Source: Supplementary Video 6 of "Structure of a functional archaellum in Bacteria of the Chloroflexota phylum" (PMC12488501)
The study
The archaellum is a rotary motility filament known from Archaea. Related genes had been reported in some bacteria of the phylum Chloroflexota. The authors study these genes and use the thermophilic, filamentous bacterium Litorilinea aerophila, previously described as nonmotile, to test what they do.

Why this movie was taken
It is one of seven similar time-lapse videos of live L. aerophila (strain DSM25763; no mutant or drug treatment is mentioned). Cells were taken from semi-solid agar motility plates, kept in filtered marine broth for 90 min at 55 °C with shaking, diluted in prewarmed medium and filmed in a glass-bottom dish on a preheated (55 °C) inverted phase contrast microscope with a 100× objective. Single panel, no fluorescent marker: cells are dark with bright halos. The thin coloured lines are probably automated TrackMate cell tracks; the paper does not explain their colours. The methods give a frame interval of 0.051 s and export at 30 frames per second; whether frames were skipped here is not stated. No clock or scale bar is visible.

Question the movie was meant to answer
Do L. aerophila cells move in liquid medium and, if so, in what way?

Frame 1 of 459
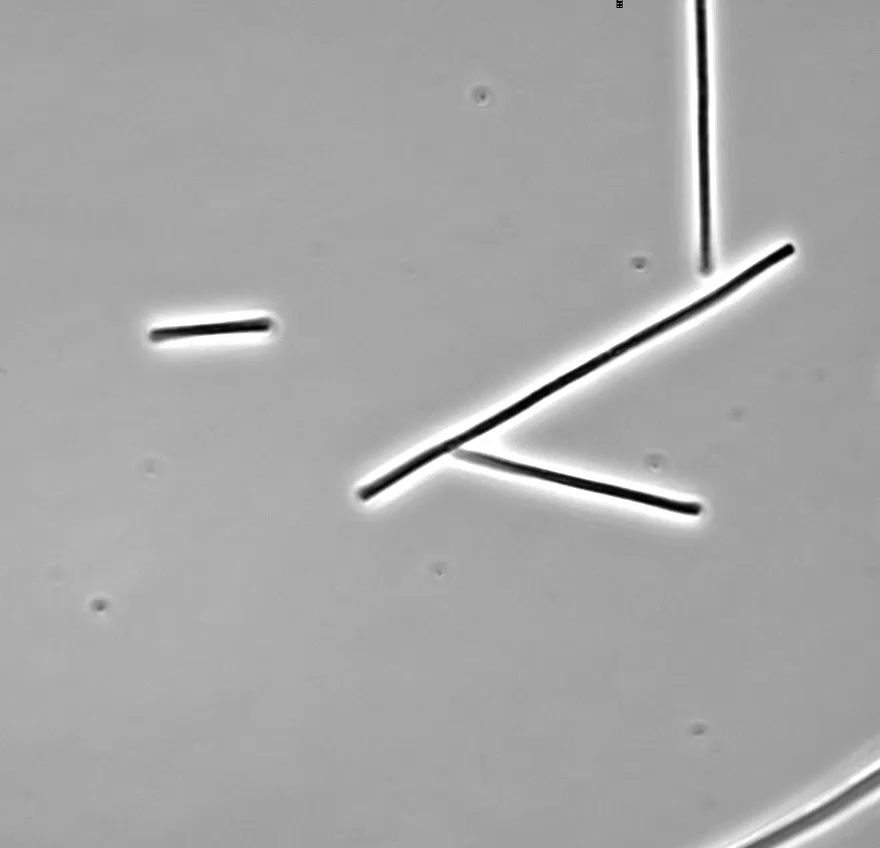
Litorilinea aerophila grows as filaments, chains of cells joined end to end, and here the filaments are stiff, nearly straight rods, the longest about four times the length of the shortest. Septa between cells are not resolved, so I cannot count the cells in each chain. In Archaea, the archaellum is a helical filament built from pilin-like subunits and rotated by an ATP-driven motor in the cell envelope, so it pushes cells through liquid as a bacterial flagellum does, though the two machines are unrelated. If the Chloroflexota genes encode a working version, this supposedly nonmotile bacterium should swim. Any such filament would be too thin to see in phase contrast, so the evidence must come from the movement of the bodies. The 55 °C stage matters because a thermophile's motors and ATP supply would probably falter in the cold.

At the start, one short filament lies free, while two others meet or nearly touch a long one. The filament beneath it fades toward its contact end, probably because it tilts out of the focal plane, which suggests suspension in liquid rather than lying flat on glass. A single frame cannot show motility. Swimming must be told apart from drift, which would carry neighbours and the small particles along together, from Brownian jitter, and from surface gliding, known in other Chloroflexota.

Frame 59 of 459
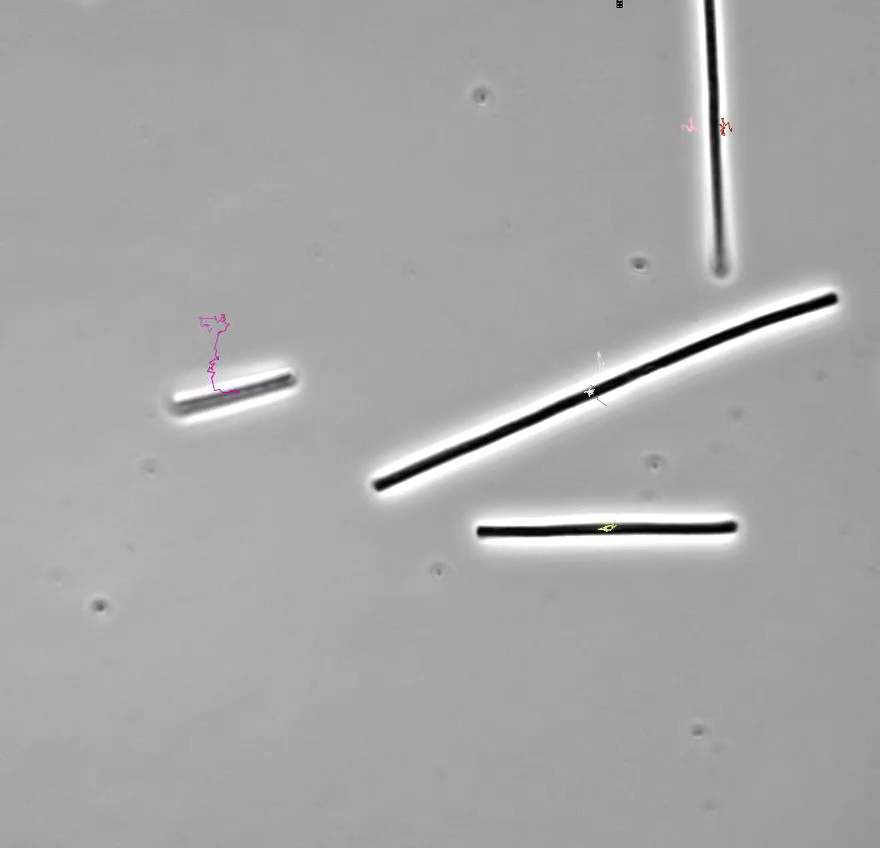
The filaments move as separate bodies in liquid, but this interval does not yet show clear swimming. The short filament turns about 40 degrees one way, then swings most of the way back while it sinks or rises out of focus. It ends about half a body length away, moved more sideways than end-first. A polar motor should drive a rod mainly along its axis, so Brownian turning plus flow could account for this.

The two touching filaments part, and the lower one swings level, so they were neighbours rather than branches. All the filaments shift broadly the same way, and one leaves the field, which points to shared drift. The specks stay fixed, probably on the glass or optics, so they cannot serve as my drift control. The lower filament also bows and straightens, so it either flexes or is gently curved and rolling about its axis; the latter would fit, but not prove, counter-rotation against a spinning archaellum.

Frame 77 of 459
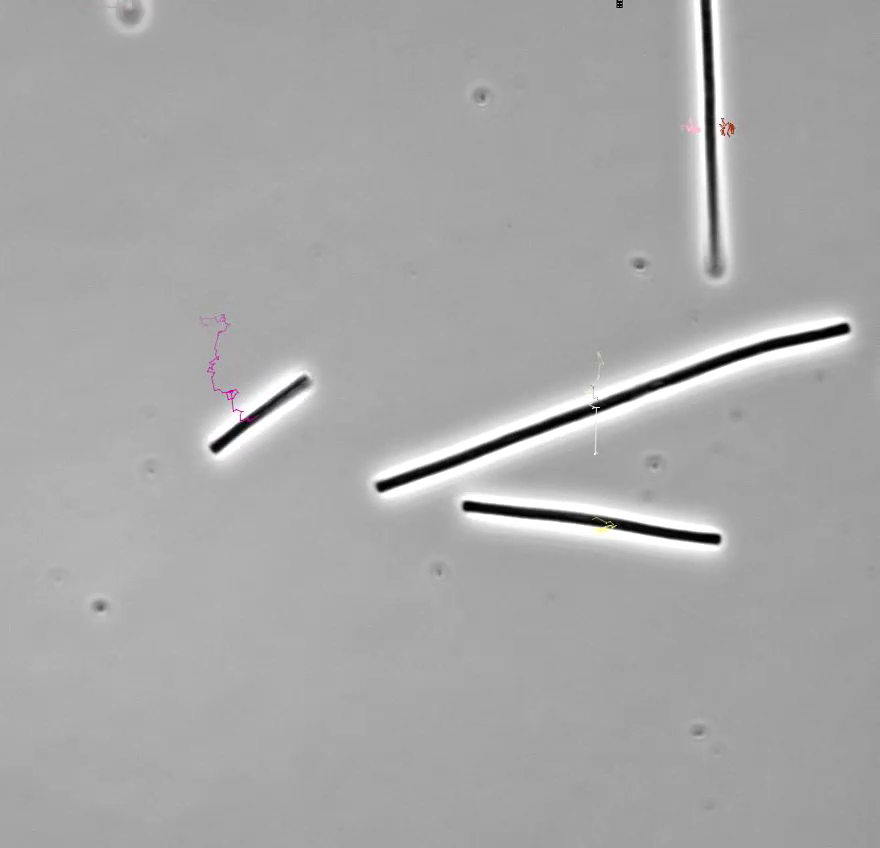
The filaments now move more independently, which weakens my shared-drift reading, but none yet swims along its axis. The short filament comes back into focus and moves about a third of a body length, mostly broadside, while its axis rocks back and forth. The lower filament shifts slightly the opposite way. It tilts one way, reverses, then swings through most of its 8-degree turn late in the interval. The longest filament pivots about a nearly stationary end. Uniform flow cannot do all this, though Brownian motion, local eddies or surface contact could.

Thermal turning falls steeply with rod length, and here the mid-length lower filament turns roughly four times less from frame to frame than the short one, as passive rods of these lengths should. Its late swing therefore needs no off-axis push from archaella, although a weak one cannot be excluded. The longest filament's bend sharpens, through flexing or rolling. Its track's sudden spike is a tracking error, as the body made no such jump. A blurred body enters the field, perhaps a filament seen end-on.

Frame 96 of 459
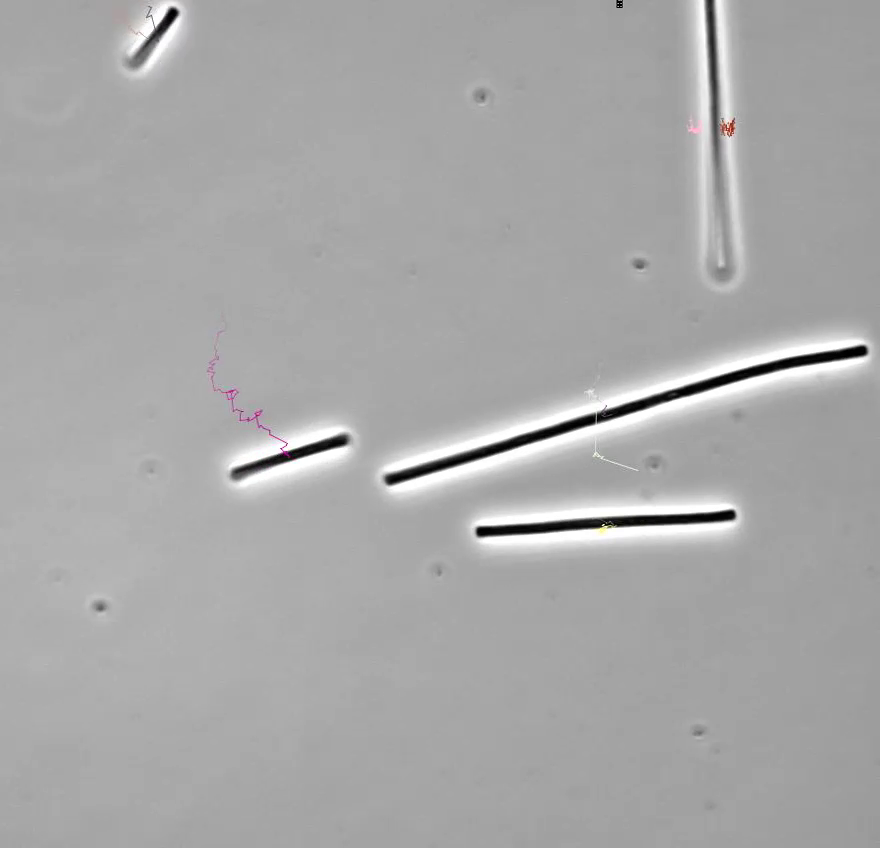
The two shortest filaments travel and reorient most, but this interval still does not separate archaellum-driven swimming from flow. The free one moves nearly half a body length, again mostly broadside, while its axis rocks: it steepens midway, then swings back about 30 degrees as it dims and refocuses. The blurred body from the last note proves to be another short filament, which was probably tilted out of the focal plane. Its leading end advances by a similar distance in roughly the same direction, as local flow could explain; it may be moving partly along its axis, but it entered too recently to judge.

The longest filament and its lower neighbour turn in opposite senses, by about 4 and 12 degrees, bringing them closer to parallel. Most of the neighbour's turn comes late. Shared rotation of the fluid cannot do this, but independent Brownian rotation could, as could straining flow, hydrodynamic coupling or off-axis thrust. Both also shift slightly the same way, so some drift probably remains. The upper filament's free end goes further out of focus, supporting tilting in suspension.

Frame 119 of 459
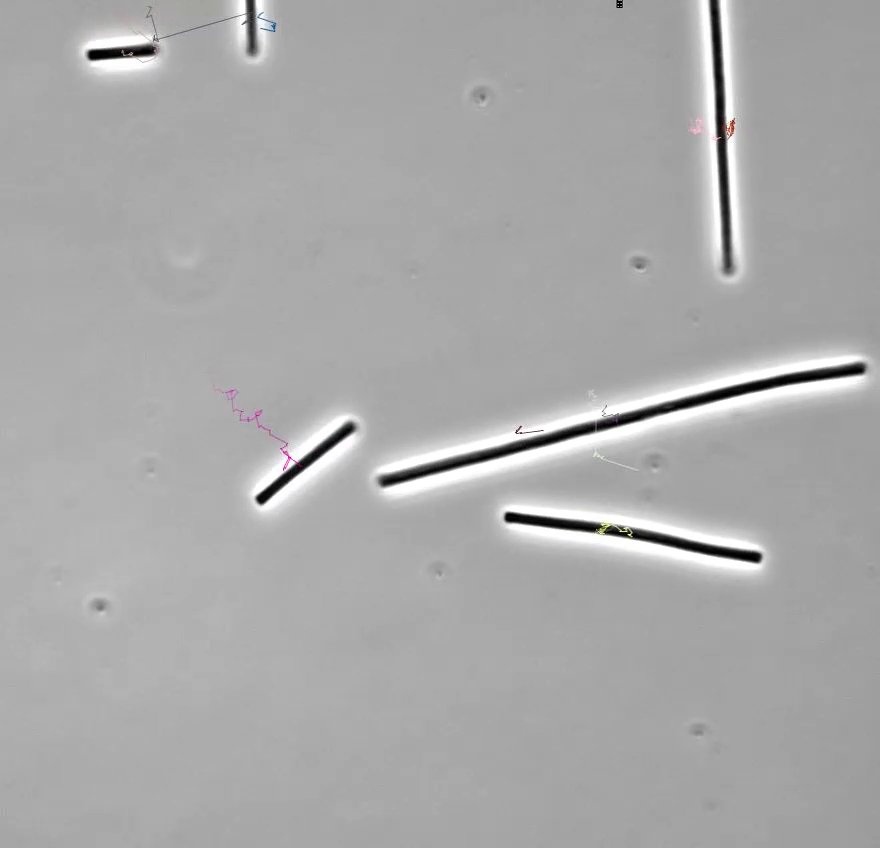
The mid-length lower filament now slips partly along its own axis, the first movement here that resembles axial thrust, though it covers only about a tenth of its length. Nearly half of the forward slip comes in one brief step and the rest is gradual. The longest filament barely moves, so uniform drift cannot explain it, but end-to-end Brownian jitter of the rod could. The lower filament then swings about 13 degrees and takes on a slight S-shape, which could be bending or the rolling of a gently helical body.

That swing undoes its near-parallel alignment with the longest filament, arguing against the steady straining flow I suggested earlier. The two short filaments turn in opposite senses, by about 20 and 50 degrees, both after rocking back and forth. Intermittent archaellum thrust would fit, but Brownian rotation remains plausible for such short rods. The upper filament's free end snaps back into focus, so its tilt is reversible. Another filament enters end-first beside the upper short one, but too little of it shows to judge swimming.

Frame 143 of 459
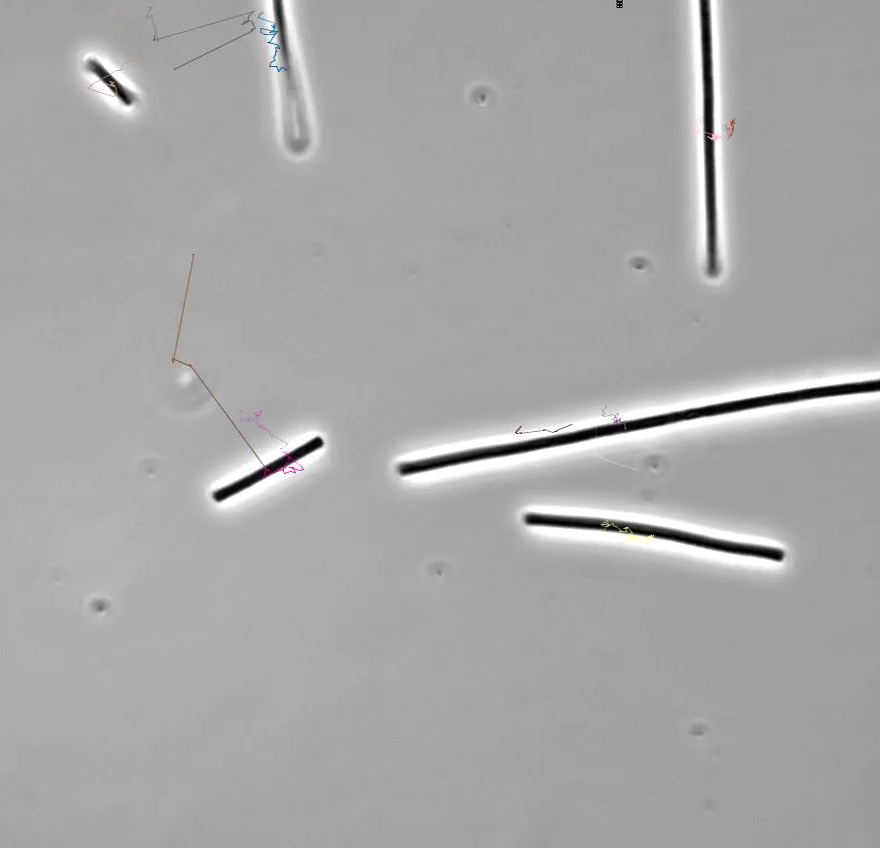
A newly entering filament gives the best candidate for swimming so far: its leading end keeps advancing along its axis from early in the interval, by nearly one short-filament length, then dips out of focus. An archaellum could drive this. However, an out-of-focus bright body nearby, perhaps a filament seen end-on or a particle, travels slightly farther in much the same direction, so local flow remains a rival explanation.

The central short filament pitches like a seesaw, one end blurring and then the other. It then refocuses and slips mostly along its axis, about a third of its length, away from the longest filament. The longest filament and its lower neighbour shift together the opposite way, by nearly equal distances, so their axial movement is probably drift. The lower one also rocks through about 10 degrees and returns, as wobble or Brownian rotation could explain. The upper short filament swings about 60 degrees, mostly early. These opposing movements rule out one uniform current but do not prove motor-driven swimming.

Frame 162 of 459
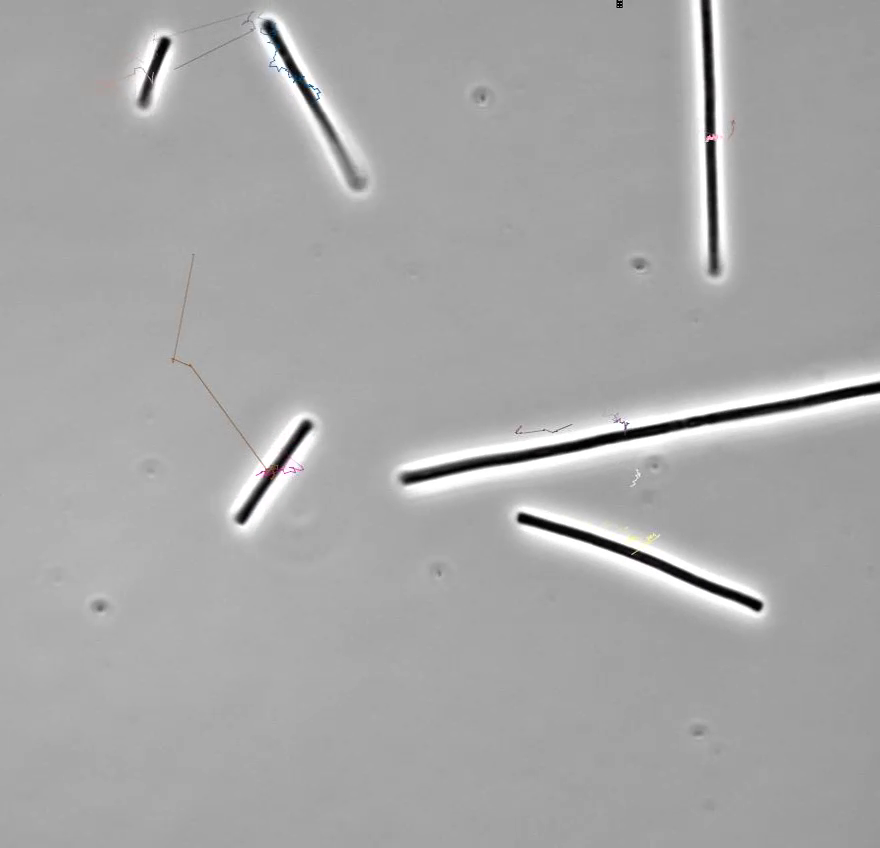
The newly entered filament remains the best swimming candidate: it keeps advancing along its own axis, by roughly 30% of its length. It is now wholly in view and turning as it goes. Its forward end blurs, sharpens and blurs again, so it probably pitches while travelling, as a rod pushed by an archaellum might. The bright out-of-focus body appears to continue the same way, fading to a faint ring, so flow at another depth is not excluded. Yet the central short filament, close to that route, hardly translates. It turns about 27 degrees almost on the spot, which a current carrying everything along would not explain.

The upper short filament moves about two-thirds of its length, broadside, tipping in and out of focus. The lower filament swings about 16 degrees, then partly returns, while its S-shape straightens and reappears. That reversible change favours rolling of a gently helical body, though flexing remains possible. The filament at the upper right stays nearly still.

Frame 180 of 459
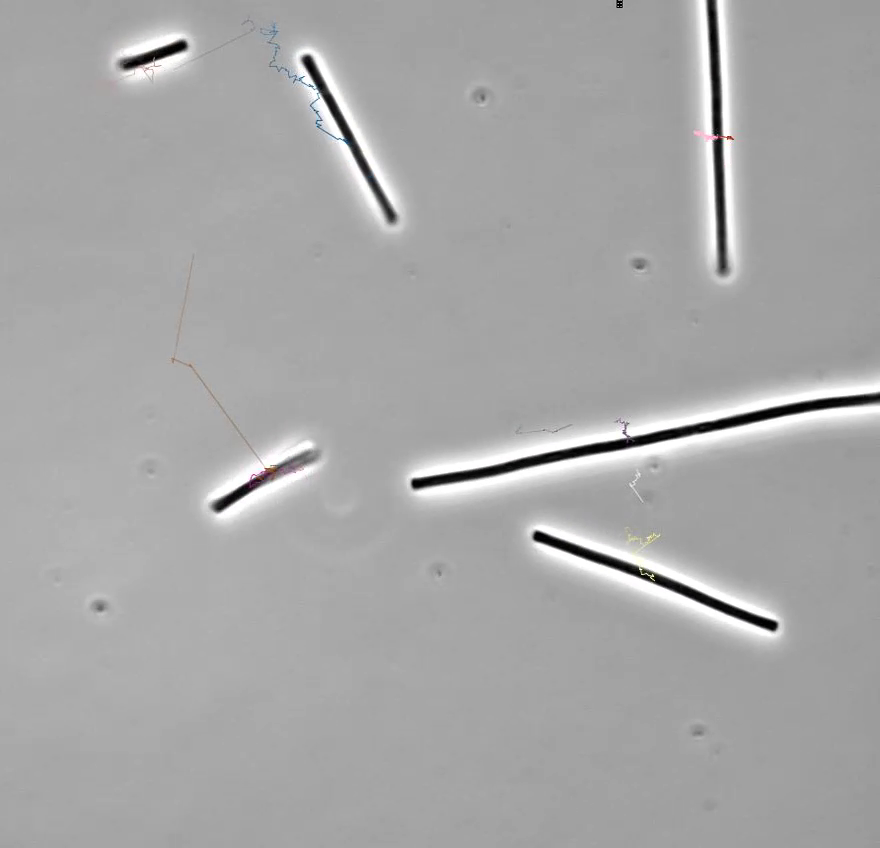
The newly entered filament is still the best swimming candidate, though drift explains part of its motion. It advances mostly along its axis, by about 27% of its length, faster in the later part. On the way its axis swings about 15 degrees and returns, and its forward end blurs and refocuses, as expected of a rod wobbling under archaellum thrust. The longest filament and its lower neighbour drift broadly the same way but less than half as far, while the central short filament shifts slightly the opposite way. The out-of-focus body now takes a different course, reversing late, which weakens my rival idea of shared local flow without excluding flow at its depth.

Both short filaments turn in the same sense, the upper by about 54 degrees, over half of it early, and the central by about 26 while one end tilts out of focus. Neither travels far, so Brownian rotation remains plausible. The longest filament, nearly straight at first, bends near the field's edge within a few frames, again through flexing or rolling.

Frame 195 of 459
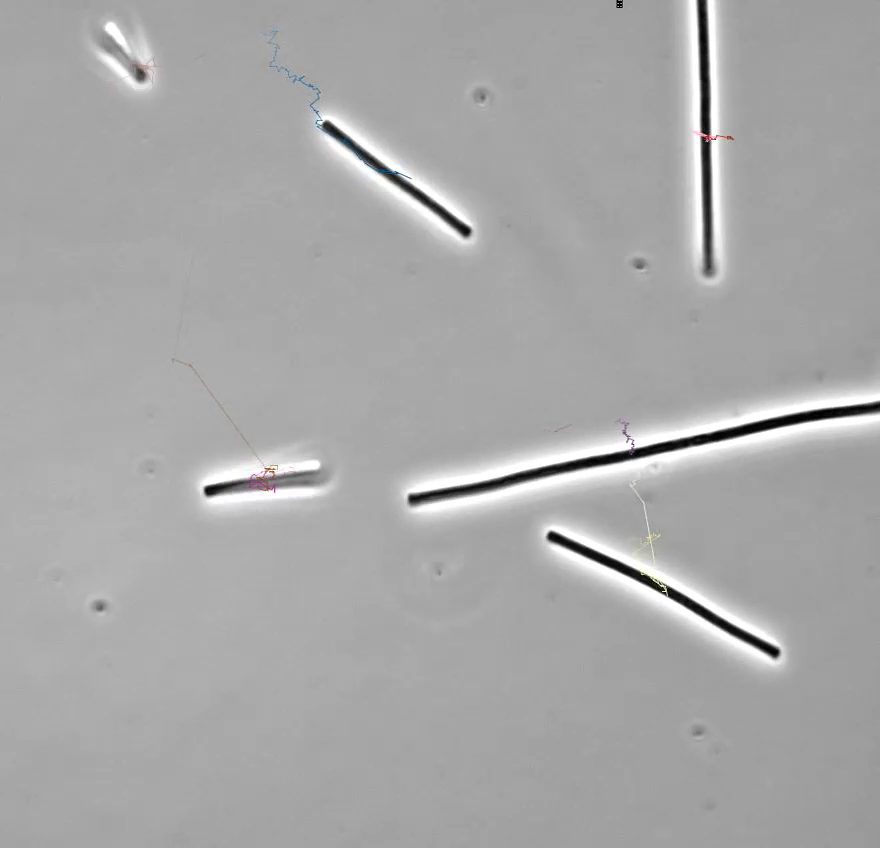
The candidate swimmer, the filament that entered from the top, advances again by about a third of its length, close to its own axis, and it holds to that axis even as it turns, as archaellum thrust from one pole would make it do. It turns about 24 degrees in two steps, and progress continues along the new heading. More of the advance comes in the first half, but this unevenness is no larger than the back-and-forth jitter expected of a suspended rod, so it does not show the motor switching on and off. Its leading end blurs as it moves; later the whole body dims and refocuses, so it pitches as it travels.

The longest and lower filaments shift far less, the upper-right one moves slightly sideways, and the central short one turns about 20 degrees, mostly early, almost on the spot. Uniform drift therefore cannot explain the advance. However, the faint out-of-focus ring now appears to travel farther in much the same direction, reviving the depth-dependent flow I had downplayed.

The upper short filament swings about 70 degrees, much of it abruptly, and tips out of focus; for so short a rod, Brownian rotation remains plausible.

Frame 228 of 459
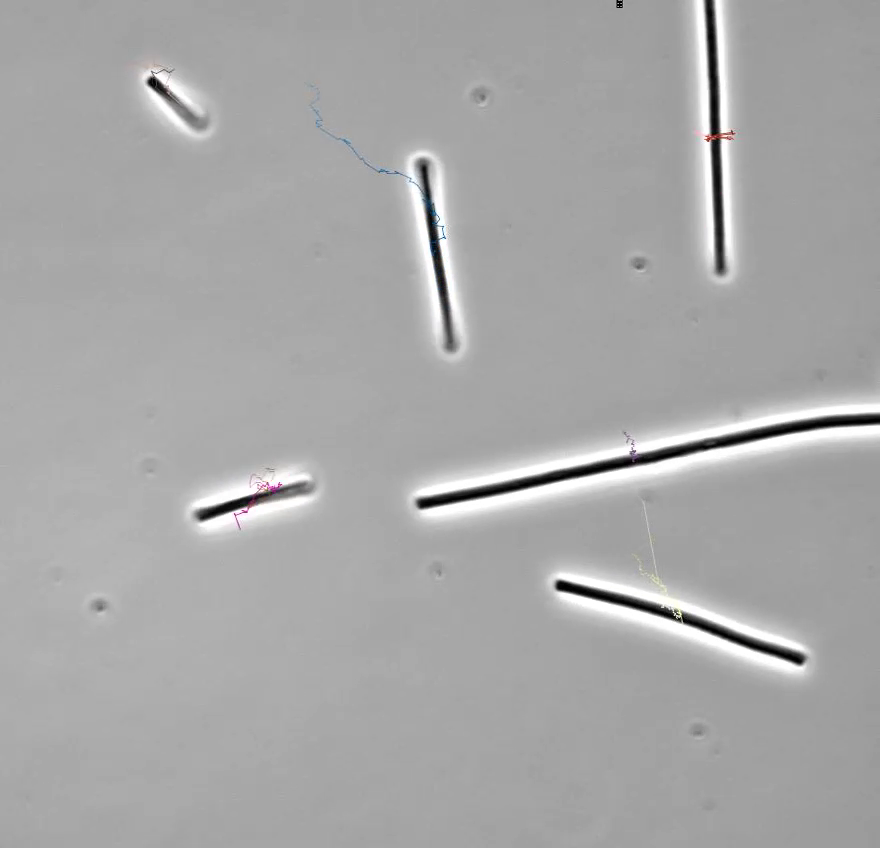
The candidate swimmer, the filament that entered from the top, keeps advancing along its own axis while that axis swings through 44 degrees, which is what a rod pushed from one pole by an archaellum should do. It travels almost half its length, faster at first than later, with little net sideways slip. The uneven pace is within the jitter expected of a rod in suspension, so it need not mean a burst of thrust followed by reorientation. Its leading end blurs and refocuses, so it pitches as it turns.

Flow is not dismissed, however. The upper short filament moves about 70% as far in a similar direction while its axis swings widely, and the faint ring travels some way along before fading, so local flow could carry all three. The longest and lower filaments shift less, broadly the same way, whereas the central short one slips the other way across the field, then partly returns. Uniform flow cannot do this; uneven flow plus Brownian motion could.

The lower filament's S-shape again straightens and reappears during a turn of about 10 degrees, still consistent with slow rolling.

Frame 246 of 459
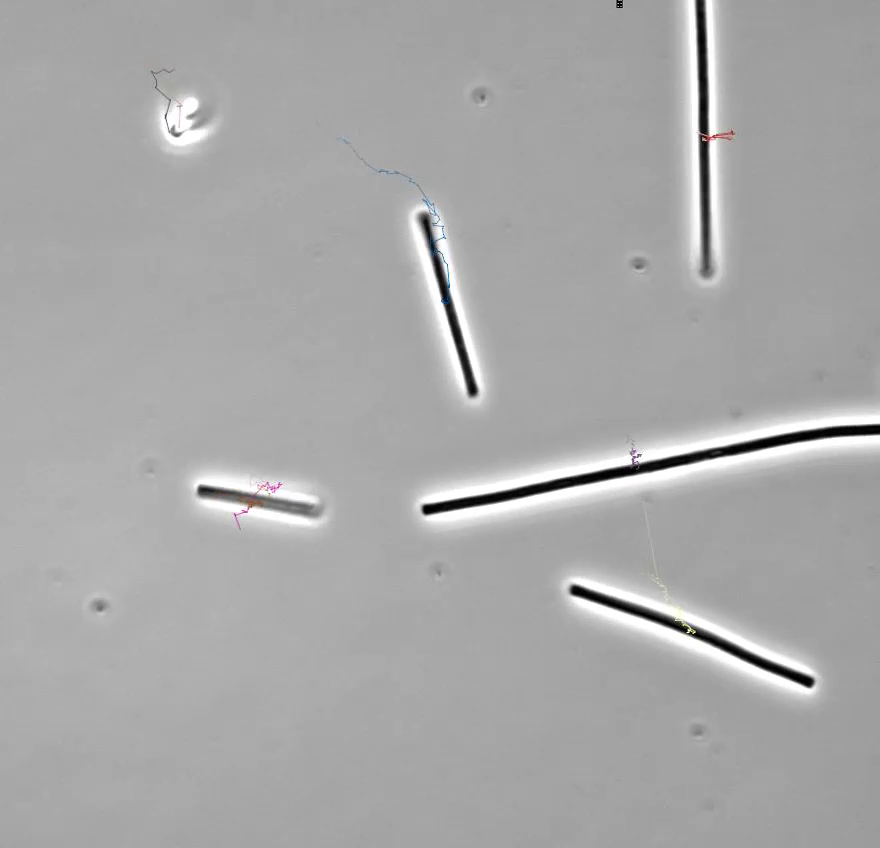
The candidate swimmer again travels along its own axis, by just over a quarter of its length, at about the same average pace as in the last interval, as steady archaellum thrust would produce. Most of the advance falls in mid-interval, between two slower spells, but a suspended rod jitters this much, so the pauses do not show the motor stopping. Its axis rocks a few degrees along the way. The lower filament shifts in a similar direction at about the same time, but only about a third as far, and the longest filament moves less still, so shared drift probably supplies part of the motion. The upper-right filament slides sideways the other way, and the central short one turns steadily by about 25 degrees almost on the spot, so one uniform current cannot explain them all.

The upper short filament swings about 70 degrees, partly returns, then tips nearly end-on, collapsing into a compact bright body. That freedom argues against surface gliding for this filament. It also makes it more plausible that the earlier bright out-of-focus body was an end-on filament. Tumbling of so short a rod still needs no motor.

